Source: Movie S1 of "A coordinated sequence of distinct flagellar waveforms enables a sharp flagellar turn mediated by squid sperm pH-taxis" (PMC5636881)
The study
Sperm of sneaker males of the spear squid Heterololigo bleekeri respond to pH gradients by changing swimming direction. The authors track single sperm and measure the movements of the head and the flagellum separately, to learn how the cells swim and reorient.

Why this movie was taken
It is cited in the analysis of head and flagellar beating during swimming. It is a greyscale transmitted-light film without fluorescent markers; the paper's flagellar analysis used phase-contrast high-speed video at 400 frames per second, with sperm in a shallow chamber between albumin-coated coverslips. Single panel, 158 frames, no printed clock, labels or scale bar. The caption gives no details, so the male type (probably sneaker), any pH gradient or other treatment, and the actual frame interval of this file are unsure. The paper gives flagellum lengths of about 65 or 90 µm, depending on male type.

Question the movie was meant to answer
How do the head and the flagellum of a swimming squid sperm move over time, and how do their rhythms compare?

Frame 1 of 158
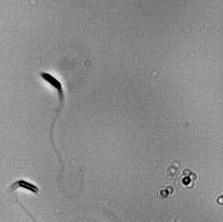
A squid sperm is a self-propelled cell: a compact, DNA-packed head pushed by one long flagellum. From other work, dynein motors along the flagellum's axoneme slide microtubule doublets against each other, and regulated sliding becomes bends that travel from base to tip. At this size viscosity dominates, so the cell moves only while it beats, and every sideways push by the flagellum must be balanced by drag and by swinging of the head. Recording both parts tests whether the head simply follows each flagellar beat or also has a slower rhythm of its own, such as rolling or steering.

In this frame the upper sperm, the likely subject, carries several bends at once: its head meets the flagellum at a marked angle, the shaft curves one way and then the other, and the faint distal part seems to hook back. That shape fits an active wave, though one frame cannot show that it is travelling. The thicker stretch just behind the head is probably the mitochondria-bearing midpiece, which in squid lies to one side of the flagellar base. A second sperm, sharply bent at its neck, lies nearby with its flagellum running out of view. The round bodies farther off are unidentified and show no flagella.

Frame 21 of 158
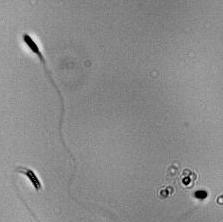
The upper sperm swims steadily head-first, gaining about one and a half head lengths, because bends form at its neck and run tailward one after another. A new bend appears behind the head about every 3.7 frames, and each crest can be followed down the shaft from frame to frame. The head rocks by roughly 5–20° at the same rhythm, as expected for recoil. The neck tightens and opens once per beat but stays bent toward one side, so the wave probably has a standing asymmetry. When it opens, a short stub parts from the flagellum behind the head, supporting a midpiece set to one side. Only in the last frames does the head begin a one-way turn.

The neighbouring sperm beats more slowly, about once in nine frames. Its flagellar loop re-forms at the neck and passes tailward while the head rocks and bobs, so it gains little ground but turns by some 30°.

A third sperm has swum in near the round bodies; its head turned and became foreshortened, probably by tilting out of the focal plane, which suggests these cells move in three dimensions.

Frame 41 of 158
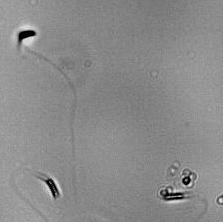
The upper sperm is turning sharply: its head swings about 110° in one direction, in two bursts. During the first, its travelling bends almost flatten from view while the head shortens by about a third and the neck bend passes to the opposite side. All three would follow if the cell rolled about its long axis and showed its flat wave edge-on, though a real loss of bending is possible. The bends then return at about four frames per beat and the head mostly rocks. In the second burst a one-sided bend builds near the flagellar base, probably by uneven dynein-driven sliding, and the head swings some 60° in about five frames, until it points back over the flagellum's convex side, with little forward progress. The turn outlasts several beats, so recoil alone cannot explain it.

The neighbouring sperm keeps its slower rhythm, its head rocking while its flagellar loop narrows and widens about every nine frames, and it gains about a head length.

The third sperm's head regains full length as it swims to the round bodies, supporting out-of-plane tilting.

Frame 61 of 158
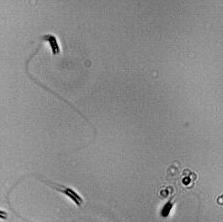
The upper sperm's beat slows as its turn continues. After a pause with the basal bend held, a bend convex away from the side the head faces appears just behind the neck and moves steadily down the shaft; a like bend forms at the base about ten frames later. That is more than twice the roughly four-frame interval it kept before the neck refolded, so its axoneme now makes large, one-sided, slow bends.

The head moves on two timescales. It bobs back and forth once per slow beat, as expected for recoil, while its axis keeps turning the same way by another 80°, now nearly doubled back beside the flagellum. Asymmetric basal bending probably drives the turn. The head also shortens, then lengthens with a changed contrast, so rolling or tilting may add to it.

The neighbour does the opposite: its head ripples now come about every three frames instead of nine, so its beat has probably quickened, and it advances about a head length. The third sperm pivots away and leaves the round bodies in place, so it was not anchored to them.

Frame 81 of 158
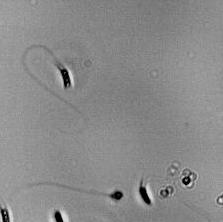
The upper sperm has finished, or at least paused, its turn and is swimming out of it. Its head axis rocks through roughly 20–30° but ends near its starting direction, so the one-way swing has stopped while the beat continues. The hooked neck opens until head, probable midpiece and proximal flagellum nearly line up, and the sharp bend becomes a broad U farther down the shaft. Probably the basal bend that swung the head has propagated tailward, leaving the head swimming antiparallel to its own distal flagellum.

Progress comes in surges: the head first backs up, then advances, stalls and advances again, gaining more than one and a half head lengths. The setbacks begin about eight frames apart, but by the end the head ripples every three or four frames, so the beat quickens as the turn ends. A slow, one-sided beat therefore goes with turning and a fast one with swimming; what sets the switch is unknown.

The neighbour advances over two head lengths as its flagellar loop opens. Its head shortens to a near-round profile, strong evidence that it pitches out of plane. The third sperm drifts farther from the round bodies while its head swings.

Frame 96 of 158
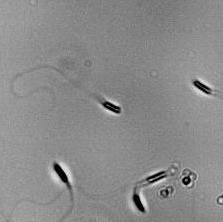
The upper sperm turns its escape from the bend into fast swimming: its head advances about two and a half head lengths without the earlier backing up. The U-bend travels tailward as the shaft lengthens ahead of it, leaving only a short distal hook, which supports propagation from the basal bend. The head ripples by a few degrees every three to four frames, the fast beat, while its axis swings about 50° against the sense of the U over several of those beats. The neck, bent one way at first, straightens and starts to bend the other. Reversed basal sliding could steer the head back like this, but so could slow rolling of a bent cell.

A sperm newly swimming in below shows both rhythms too: its head swings from one side to the other and back in about 12 frames, with smaller rocking every four or so. The third sperm rocks about every seven frames. The neighbour's round head lengthens as it pitches back into the plane. It crosses the third sperm's neck and carries on, probably passing at another depth, though brief contact is possible.

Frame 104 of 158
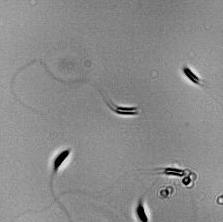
The upper sperm keeps steering while it swims. Its head advances about two-thirds of a head length and turns another 25° or so against the sense of the old U, with only slight beat-linked ripples, so the counter-turn continues over several fast beats. Head and flagellum had been nearly in line; now a bend of about 50° sits at the neck, the oppositely curved bends ahead of it have moved tailward, and the distal hook unrolls into a wide arc. Renewed one-sided dynein sliding near the base could drive this; rolling that brings a fixed neck bend into view is the alternative.

A sperm facing it beats more slowly: its head swings about 50° one way in four frames, then back, predicting a beat of roughly 8–9 frames. The sperm below rocks by 10–20° about every four frames while holding one side, then flips about 60° within three frames, its head briefly short and curved, so rolling or pitching probably contributes.

The two cells with crossed necks separate, one reaching the round bodies and the other leaving the field, so any contact was not lasting.

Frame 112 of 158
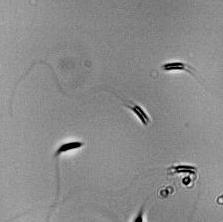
The upper sperm reverses its steering: its head swings about 55° back toward the sense of the old U, then begins to recoil, while the cell gains roughly two-thirds of a head length. The neck bend straightens and moves tailward into the shaft, and a bend of opposite curvature forms behind the neck. Dynein-driven sliding may have switched sides at the base. The preceding counter-turn lasted more than 20 frames, several fast beats, and this reversal takes about two, so the head is alternating on a scale slower than the beat. Rolling of a cell with a fixed neck bend would look the same.

The sperm at the round bodies tilts about 45° and returns in roughly eight frames as it slides past them. The lower-left sperm turns by more than 40° and swings partly back, its neck shifting sideways opposite to its head tip, as expected for recoil. The facing sperm's head reaches its next extreme 8–9 frames after the last, as predicted, then turns rapidly by about 75° in four frames and holds that angle while advancing.

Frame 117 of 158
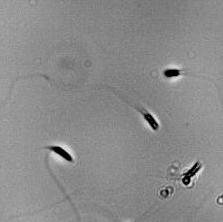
The upper sperm now shows flagellar beating with little steering. A bend appears at its neck within a frame or two and travels tailward, while older bends move farther along the shaft. After four to five frames the waveform has nearly repeated, yet the head axis has swung less than 10° and largely returned. The cell gains about half a head length by advancing, stalling as the neck bends, then advancing again about four frames later. Its beat is thus near four frames, much as when it swam before the turn, so the ten-frame spacing seen during the turn was a real slowing.

The lower-left sperm does the opposite, turning about 50° without forward progress. Its neck shifts away from the head tip and folds into a hairpin, much as the upper cell did during its turn; strong one-sided basal sliding probably drives both.

The facing sperm tilts about 35° and returns while its head shortens, suggesting pitching or rolling. The sperm at the round bodies holds its angle, then tilts abruptly by about 40°.

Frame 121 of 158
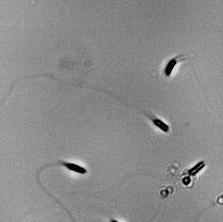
The upper sperm completes another beat while its head makes a small net turn. A bend forms at the neck as the head stalls, then passes into the shaft, leaving head and proximal flagellum in line again after four frames. This supports a 4–5-frame beat, although the distal waveform does not repeat exactly. The cell gains about half a head length, and its axis ends about 15° off after a slight opposite dip, so recoil does not fully cancel. A dense spot runs tailward along its flagellum; it is probably a stretch seen nearly end-on, suggesting a three-dimensional wave.

The lower-left sperm swims out of its hairpin. The neck fold opens into a broad U farther down the shaft, while the head dips, swings back about 20° and advances faster, gaining most of a head length. This repeats the upper cell's earlier turn and escape.

The facing sperm pivots about 60° around its head tip, fastest midway. Its head lengthens, so pitching or rolling probably accompanies strong basal bending.

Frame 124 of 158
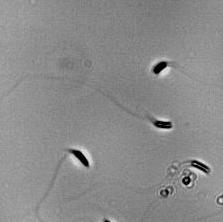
The sperm are bending at their flagellar bases, and in the upper sperm this now turns the head more than it drives the cell. Its head swings about 30° steadily in one direction with almost no advance, while a bend opens at the neck and earlier shaft bends shift tailward. One-sided basal sliding, or rolling of the bent cell, could cause this. The stall lasts less than one four-frame beat, so it can belong to the beat, but the turn carries on from the one before and is the slower movement on top of it. Behind the head, a short thick stub now separates from the flagellum, supporting a midpiece set to one side of its base.

The lower-left sperm turns about 30°, mostly late. Its U travels tailward as a new neck bend of the same sense forms, suggesting repeated one-sided bending rather than balanced alternation. The facing sperm swings about 35°, then starts back while advancing, as expected for a beat-linked swing. The sperm at the round bodies pivots about 70° around mid-head, accelerating, without displacing them.

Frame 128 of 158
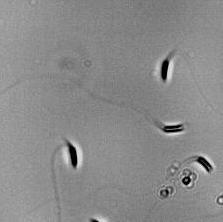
The sperm again combine steady beating with unequal steering. The upper sperm now mainly swims: its head gains about 0.6 of a head length, mostly early and then nearly stalling, while its axis wavers and ends only 10–15° off. Its faint proximal flagellum roughly regains its starting shape after about three frames as a bend then moves tailward, so a short beat remains plausible and the preceding 30° turn probably reflected asymmetric bending rather than a slow beat.

The lower-left sperm does the reverse. Its head swings about 30°, fastest at first, without net advance; the neck backs away and the fresh basal bend tightens into another hairpin. Repeated one-sided dynein-driven sliding would explain this.

The facing sperm swings about 40°, also mostly early, then begins to recoil. Its neck folds sharply and its head lengthens by nearly half, good evidence that it pitches back into the focal plane. The sperm at the round bodies nearly holds its angle, then tips 15–20° within one frame.

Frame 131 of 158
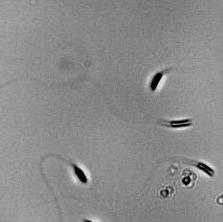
The sperm are converting sharp basal bends into travelling waves. In the sperm between the topmost cell and the round bodies, one crest moves tailward by most of a head length per frame, while an opposite bend forms ahead of it and the neck straightens. Its head tips about 12° and returns within three frames, advancing mostly late. The neck has not regained its starting shape, as expected if three frames are a little less than one beat. Two fine threads now trail this head, which itself shows as two lines; they could be the flagellum and an offset midpiece, or the edges of a defocused neck.

The topmost sperm swings about 25°, fastest midway, then begins to recoil as its neck straightens and bends again on the same side, suggesting biased basal dynein activity.

The lower-left sperm's hairpin opens into a broad U as it gains nearly a head length, its second such escape, about nine or ten frames after the first, so its beat is slow. The sperm at the round bodies tips about 15°, swings back further, and unfolds its neck with little advance.

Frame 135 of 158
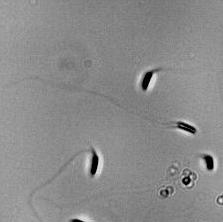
The sperm are making new basal bends, and most of these steer the head more than they propel the cell. The topmost sperm is the exception. Its head rocks about 15–20° and starts the same swing again four frames after the last, gaining ground while its neck straightens and rebends in step. Here head and neck return together, supporting a beat near four frames, though one repeat is little evidence.

The sperm below it stalls as its shaft bends run tailward and flatten, then advances about a third of a head length while tipping. Its head turns 30° one way without reversing, half of that in the last frame, so slower steering is added to its beat.

The lower-left sperm folds into a third hairpin. Its head turns about 40°, fastest midway, and recoils backward by half a head length. The old U travels tailward as a same-sense bend replaces it, consistent with persistently biased dynein activity. The sperm at the round bodies turns about 45°, accelerating; its head shortens and darkens, so pitching or rolling probably contributes.

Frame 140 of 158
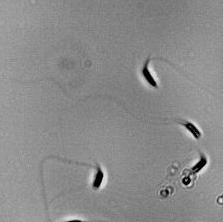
The sperm again split between propelling and turning, and the topmost cell has switched to turning. Its head swings about 50° one way, steadily and slowing only at the end, and gains no ground, while the neck shifts opposite to the head tip and the base curls until the flagellum nearly doubles back beside the head. This repeats the lower-left cell's hairpin, probably through one-sided basal dynein sliding. Five frames without a reversal exceed its previous four-frame swing, so its beat has probably slowed as the hairpin formed.

The sperm below shows both rhythms: its head turns about 35° within two frames, then largely holds, while bends run tailward and the proximal waveform nearly recurs after four frames. That supports a roughly four-frame beat beneath slower steering.

The lower-left sperm escapes its third hairpin, gaining about 0.7 of a head length as the U travels tailward; its head abruptly tips back about 25° as a same-sense neck bend re-forms. The sperm at the round bodies turns another 50° or so in the same sense and lengthens, probably pitching into plane, with its tip reaching but not displacing them.

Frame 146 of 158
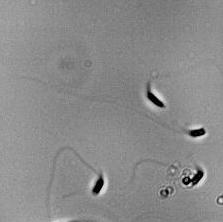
The sperm turn sharp basal bends into thrust, at rates that differ between cells. The lower-left sperm folds into a fourth hairpin, its head recoiling about 0.4 of a head length, then advances about 0.7 as the bend opens tailward into a broad U. Its last three hairpins came roughly seven frames apart, down from about ten for its first ones, so each is probably the dominant bend of an asymmetric beat that is quickening, not a separate steering episode.

The topmost sperm also beats slowly: its head swings about 40° in a six-frame cycle, gaining one head length mostly early, while its basal arch travels tailward.

The sperm below turns about 55° without reversing, as its bends flatten, and its head shortens. It still advances in surges about four frames apart, so this turn is slower than its beat, and rolling may carry the neck bend edge-on. Its paired threads are more likely the edges of a defocused flagellum than a midpiece.

The sperm at the round bodies overlaps one without displacing it, probably at another depth; its flagellar arch also travels tailward.

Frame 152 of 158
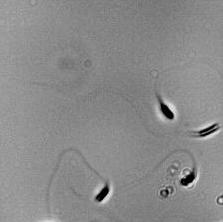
The lower-left sperm completes what looks like a full asymmetric beat, with head and flagellum in the same rhythm. Its broad U passes tailward as a same-sense bend forms at the neck, sharpens into a fifth hairpin about halfway through, then opens into a new U like the starting one. Meanwhile its head tips about 20°, swings back further and tips again, advancing nearly half a head length. This beat takes about six frames, slightly less than the last, and is probably driven by repeatedly one-sided basal dynein sliding.

The topmost sperm differs: its head swings about 25–30° and returns in four frames, so one beat period does not fit every cell. Its head shortens on the return, suggesting pitching or rolling.

The sperm below turns about 30°, then swings back a little as its neck bends, as expected for a beat-linked ripple on its slower turn. Its neck now bends to the side opposite its last strong bend, and its head becomes two parallel lines, supporting defocus for its paired threads.

The sperm at the round bodies arches its flagellum and advances late, its head shortening over one body while the others stay put.

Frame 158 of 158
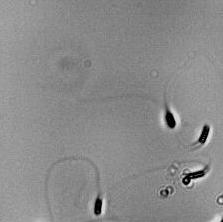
The lower-left sperm now shows the clearest coupling of head and flagellum. A same-sense bend forms at the neck, travels tailward and replaces the old U, while the head rocks back and forth by 20–30°. Head and waveform both recur after about four frames, with a little over half a head length gained. Its beat has shortened step by step from about ten frames when it first folded, so it is probably recovering a fast beat while its bends stay biased to one side. Biased basal dynein sliding would explain that bias.

The topmost sperm rocks by only 10–20° while its axis drifts about 20°. The sperm below turns about 45° without lasting reversal, slowing at the end. Its neck stays bent to one side and its contrast changes, so tilting or rolling probably accompanies this slower movement.

The sperm at the round bodies backs off as its arch flattens tailward. Its head lengthens, probably pitching into plane, and uncovers a stationary body.

Overall, the head rocks once per flagellar beat and also turns more slowly; frequencies in hertz need the frame interval.

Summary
Squid sperm swim by sending bends from the base to the tip of the flagellum. In other sperm, dynein-driven sliding of axonemal doublets makes these bends; here they push the cell while the head recoils. The original upper sperm first swam steadily, with a new neck bend about every 3.7 frames (frames 1–20). It then turned: its head shortened and its neck bend changed side (21–27), its head swung about 110°, then 80° more (to 61), and its beat slowed to about ten frames (44–72). By frame 81 the hook had become a broad U, the beat was back to three to four frames, and the cell escaped quickly (to 96). It then swam with its head swinging slowly from side to side (82–158). The neighbour went from nine frames per beat to about three near frame 45. The lower-left sperm flipped its head (102–104), slowed to about ten frames per beat with hairpin necks, then quickened through nine, seven and six to about four (145–158). Several heads shortened or changed contrast, probably by tilting or rolling. The frame interval is unknown, so real durations and speeds are too.

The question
The movie answers this in frames, not seconds. The head has a fast rhythm equal to the flagellar beat, one rocking per bend. This holds in fast swimming (about 3.7 frames for both head and flagellum, upper sperm, 1–20) and in slow, one-sided beating (about nine to eleven frames: neighbour 1–44, upper 44–72, lower-left 102–131). The head also has a slower movement. In the upper sperm from frame 82 its axis swings back and forth about every 26 frames, while small ripples and bursts of advance keep the beat of about four frames, a ratio near 1:6. The neck bend changes side at the same slow rhythm, roughly opposite to the head. That rests on one cell and about three cycles, and other cells do not show a regular slow rhythm. If the file keeps 400 frames per second, the fast beat would be about 100 Hz and the slow swing about 15 Hz; a different interval would change both. Crests can be followed from frame to frame, which argues against aliasing without excluding it.

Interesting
1. Turning goes with a slow, one-sided beat and straight swimming with a fast one (21–81 in the upper sperm, 102–158 in the lower-left). Both cells first flipped or shortened the head, and both recovered the fast beat. I am confident of the pattern, unsure of the cause. In sea urchin sperm each turn follows a rise in calcium (PMC7093112), which nothing here reports. Calcium imaging during a pH step would test it.

2. The slow swing could be rolling. A cell with a fixed neck bend that turns about its long axis would show the bend alternating sides and its head shortest as the bend passes edge-on; the head is indeed shortest at about 122 and 145, near two such crossings. In mouse sperm, rolling lets an asymmetric beat give straight paths, and rare rolls change direction abruptly (PMC4354980). True side-to-side steering is the alternative. Three-dimensional holographic tracking, or a mark on one side of the head, would separate them.

3. A stub parts from the flagellum just behind the upper sperm's head (2, 27, 50, 124). It is probably the midpiece, set to one side, which might bias drag. The paired threads behind some heads (131, 147) appear with heads seen as two lines, so defocus is likelier there. A focal series with a mitochondrial dye would decide.

